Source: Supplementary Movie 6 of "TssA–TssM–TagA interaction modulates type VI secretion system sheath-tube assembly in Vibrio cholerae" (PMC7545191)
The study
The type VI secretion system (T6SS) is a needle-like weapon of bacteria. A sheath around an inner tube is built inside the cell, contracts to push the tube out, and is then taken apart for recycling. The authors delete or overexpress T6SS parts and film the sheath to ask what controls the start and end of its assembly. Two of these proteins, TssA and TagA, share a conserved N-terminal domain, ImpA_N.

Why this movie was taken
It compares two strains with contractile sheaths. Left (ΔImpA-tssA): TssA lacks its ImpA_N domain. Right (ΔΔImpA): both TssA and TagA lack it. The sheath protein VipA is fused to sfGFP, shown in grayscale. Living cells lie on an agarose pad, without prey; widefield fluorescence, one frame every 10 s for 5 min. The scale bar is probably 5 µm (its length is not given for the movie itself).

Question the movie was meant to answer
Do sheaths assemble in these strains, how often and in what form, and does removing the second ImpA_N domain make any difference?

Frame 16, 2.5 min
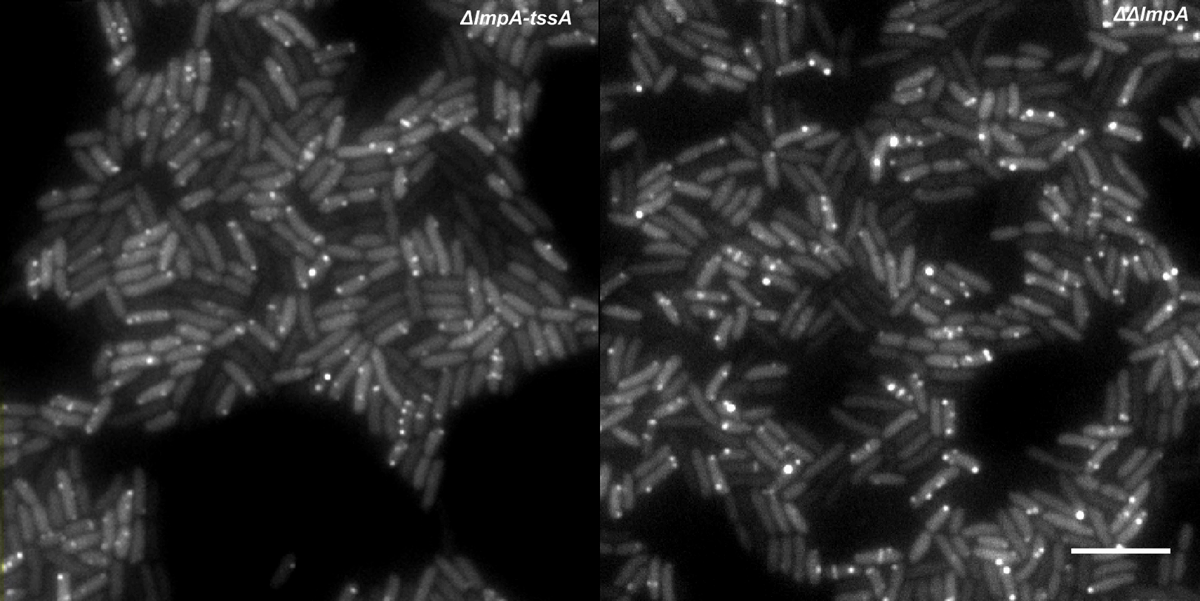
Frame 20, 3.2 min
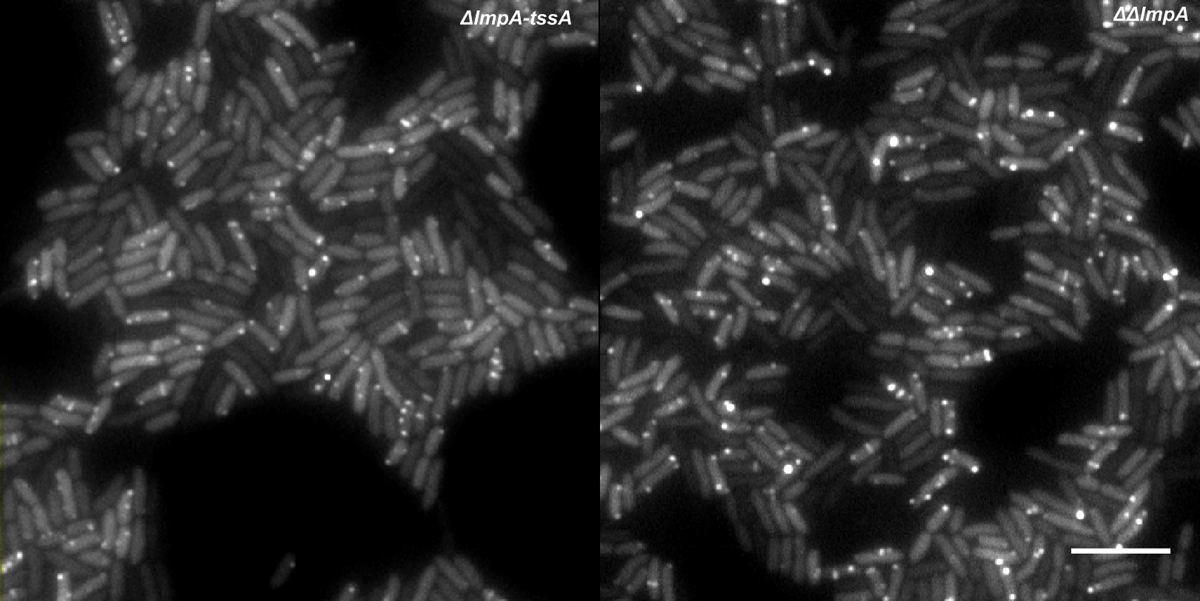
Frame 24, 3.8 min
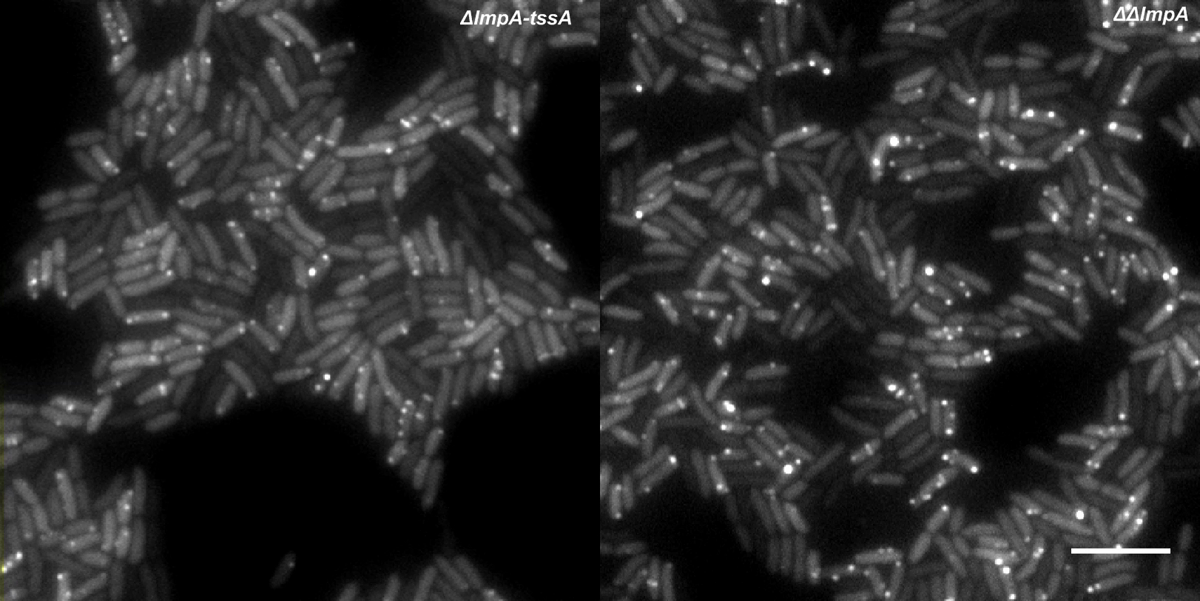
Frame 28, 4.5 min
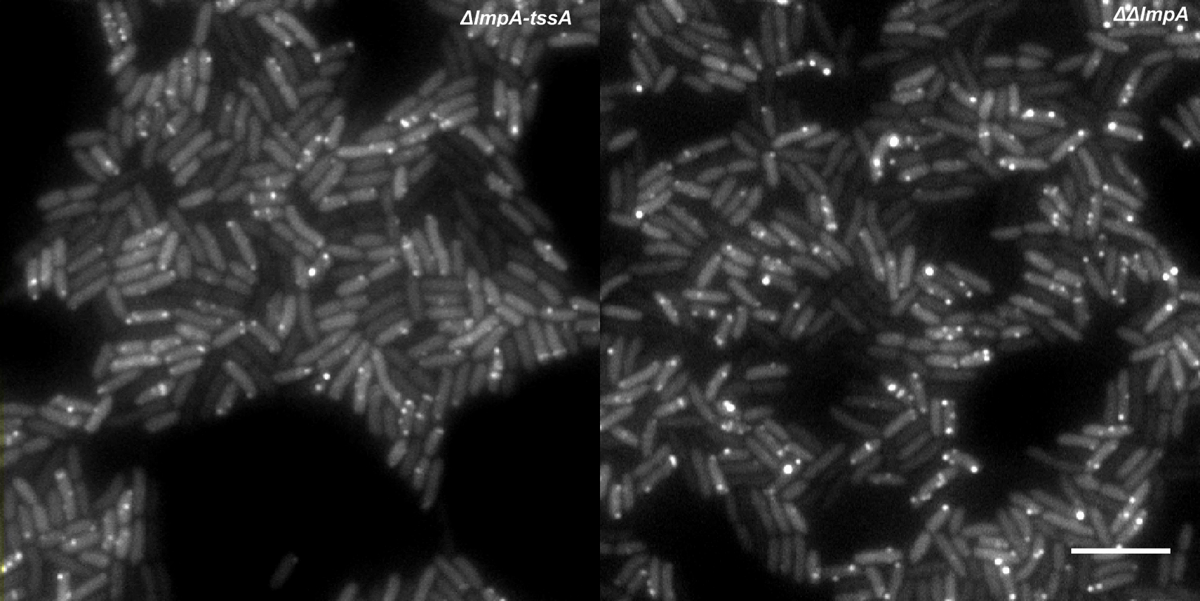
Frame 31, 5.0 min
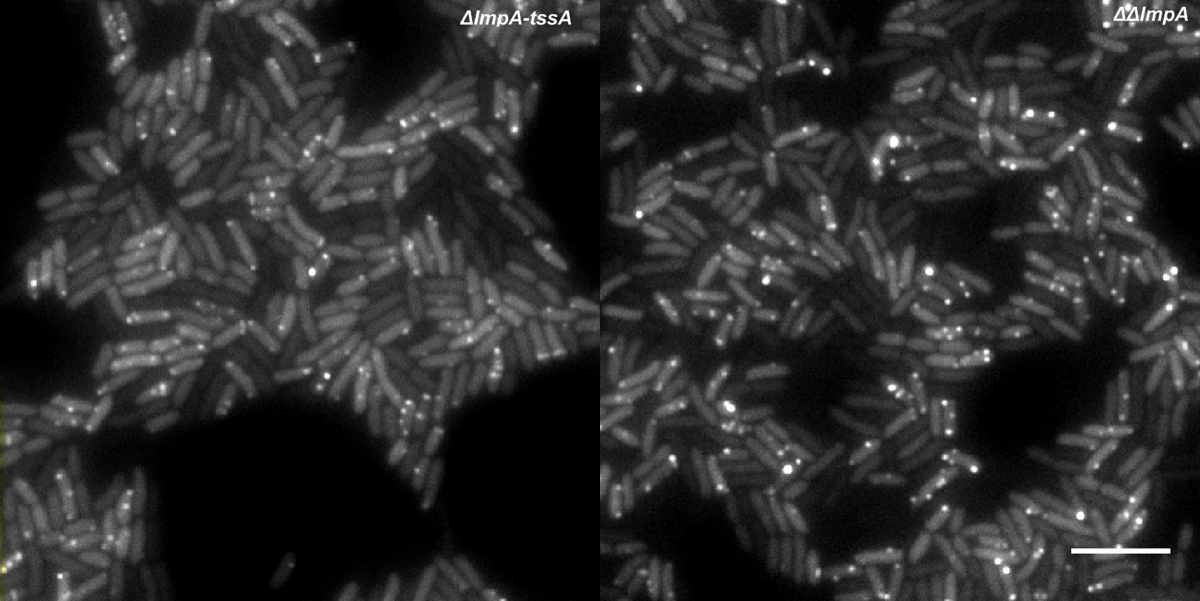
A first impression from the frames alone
Touching sibling-like cells start sheaths one after another, forming an array of foci and bars in near register. Seen: this stack has only a few foci early on. From about 2.3 min it gains foci at staggered times, and by 4-5 min it shows a grid of foci and thin transverse bars across adjacent cells, while an older bright focus beside it stays steady. Most of the colony does nothing comparable. Established: P. aeruginosa can fire back at a neighbour's T6SS attack, whereas V. cholerae is described as assembling without such a trigger. Inference: contact or a hit from a neighbour might locally favour initiation, siblings might have inherited more of a limiting baseplate or membrane part, or equal cell geometry and chance could align the foci. The staggered onset and the growth into bars argue against a pure focus shift, but a local improvement in focus could still have revealed some foci.

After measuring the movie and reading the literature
Slow sheaths in three bright, touching bacteria
Three touching bacteria do start spear sheaths one after another, but across the colony brighter cells start more of these spots and no extra neighbour effect was detected; the two sheaths that could be measured grew about as slowly as those already reported for bacteria lacking the whole TssA protein.

What cannot be settled comes first: lineage, a non-firing control and depth were not filmed, and the neighbour tests used all lasting foci rather than proven sheaths.

The stack is real. Near the middle of the ΔImpA-tssA colony, three parallel cells gain foci at different times, and by 4-5 min two carry clear transverse bars. In both, one end stays put and the other advances linearly, at 2.9±0.15 and 4.9±0.5 nm/s if the scale bar is 5 µm. One shortens and brightens in the final frame. They look like sheaths under construction.

Does contact matter? I find no sign of it beyond brightness. Of 318 cells, 105 gain a lasting focus. Onsets rise from 0.08 to 0.78 per cell from the dimmest to the brightest fifth, and touching cells resemble one another in brightness. Active cells touch more often than random ones (69 pairs against 48.6), but not more than equally bright ones (64.8; same at four of four thresholds in a repeat). Onset times are not coupled. Alignment is near chance in five of six tests. Against this reading, the stack ranks among the two or three busiest of 1,290 touching triples at two of four thresholds, though fourth-percentile or ordinary at the others. The test would miss a moderate effect about a quarter to a third of the time.

Did the structures just come into view? The left panel jumps 1.45-fold at frame 8, which exaggerates early emptiness. The bars start later, and local sharpness is flat.

The simplest account is that brighter cells start sheaths independently, and slow growth keeps several in sight at once. That brightness is shared through kinship is inference.

The slowness is the more useful lead. Parental bars in two Movie 3 cells seem to finish within one or two frames, judged by eye. Schneider and colleagues reported 23 nm/s in the parent and 3 nm/s without TssA. The source paper plots assemblies per cell for this domain mutant (Figs 4, 5), and I found no speed in it. Two bars in one field hint that losing ImpA_N alone gives a similar speed, consistent with this domain binding sheath. Two bars cannot speak for the strain, and my automatic survey, which I judged unreliable, did not show it slower than the parent. Hand-tracing about fifty bars per strain at 2 s intervals would decide it.

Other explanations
(1) Contact or a neighbour's hit favours initiation: 10%. For: adjacency, staggered onset, raw p 0.001, high rank of this stack at two thresholds. Against: nothing left after brightness matching, no time coupling, no contraction at the stack noticed before the onsets (by eye, 10 s frames). Power was only 63-78% for a moderate simulated effect, so a weak or sheath-only effect remains open.
(2) Inherited limiting baseplate or membrane part, beyond general expression: 12%. For: brightness is neighbour-correlated. Against: no residual clustering after matching. Cannot be separated from expression here.
(3) Focus improvement or the frame-8 step revealing old foci: 5%. For: the step is real and made bottom-cell foci visible. Against: bars start at frames 14 and 22; edges advance one way; sharpness is flat.
(4) Drifting aggregates: about 3% for the two bars (fixed end, linear growth); plausible for some round foci, such as the mobile one in the top cell.

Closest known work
PMC6745524 (passages opened), the nearest: V. cholerae ΔtssA polymerises sheaths at 3 nm/s, against 23 in the parent and 13 in ΔtagA, with mostly dynamic spots. Same: speed and appearance. Differs: whole-gene deletion. What is left as new: two bars at a similar speed when only ImpA_N is missing.
PMC11106082 (passages opened): TssA Nt1 (ImpA_N) domain binds the sheath, mainly P. aeruginosa; no speed for this mutant in those passages.
PMC11323562 (passages opened): space- and time-correlated sheath assembly between P. aeruginosa sisters; calls other bacteria's assembly unregulated. No such coupling detected here.
PMC7545191 (source, opened): counts sheaths, no speed found.
PMC4594159 (abstract only): unprovoked assembly in Serratia.
A 2022 EMBO J paper on assembly in response to cell contact (Lin et al., cited) was not found in the search, so unread; contact-guided placement is therefore not new as an idea.

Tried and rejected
Automatic growth detectors: line filter gave 158 and 251 candidates including the text label; a kymograph version gave no output; a third gave 190, 112, 71 and 250 'events', mostly noise by eye. Its medians (17.5 and 12.5 nm/s in Movie 6 left and right, 8.7 in Movie 3 ΔImpA, 18.9 in parental) do not show Movie 6 left as slower than parental. They are discarded because the detector fires on flicker and did not visibly recover the known bars, but they mean that strain-wide slowness is unproven. First clustering run split cells; repeated with merged cells. One alignment p of 0.043 among six tests is not kept. Local refocusing tested, not supported.

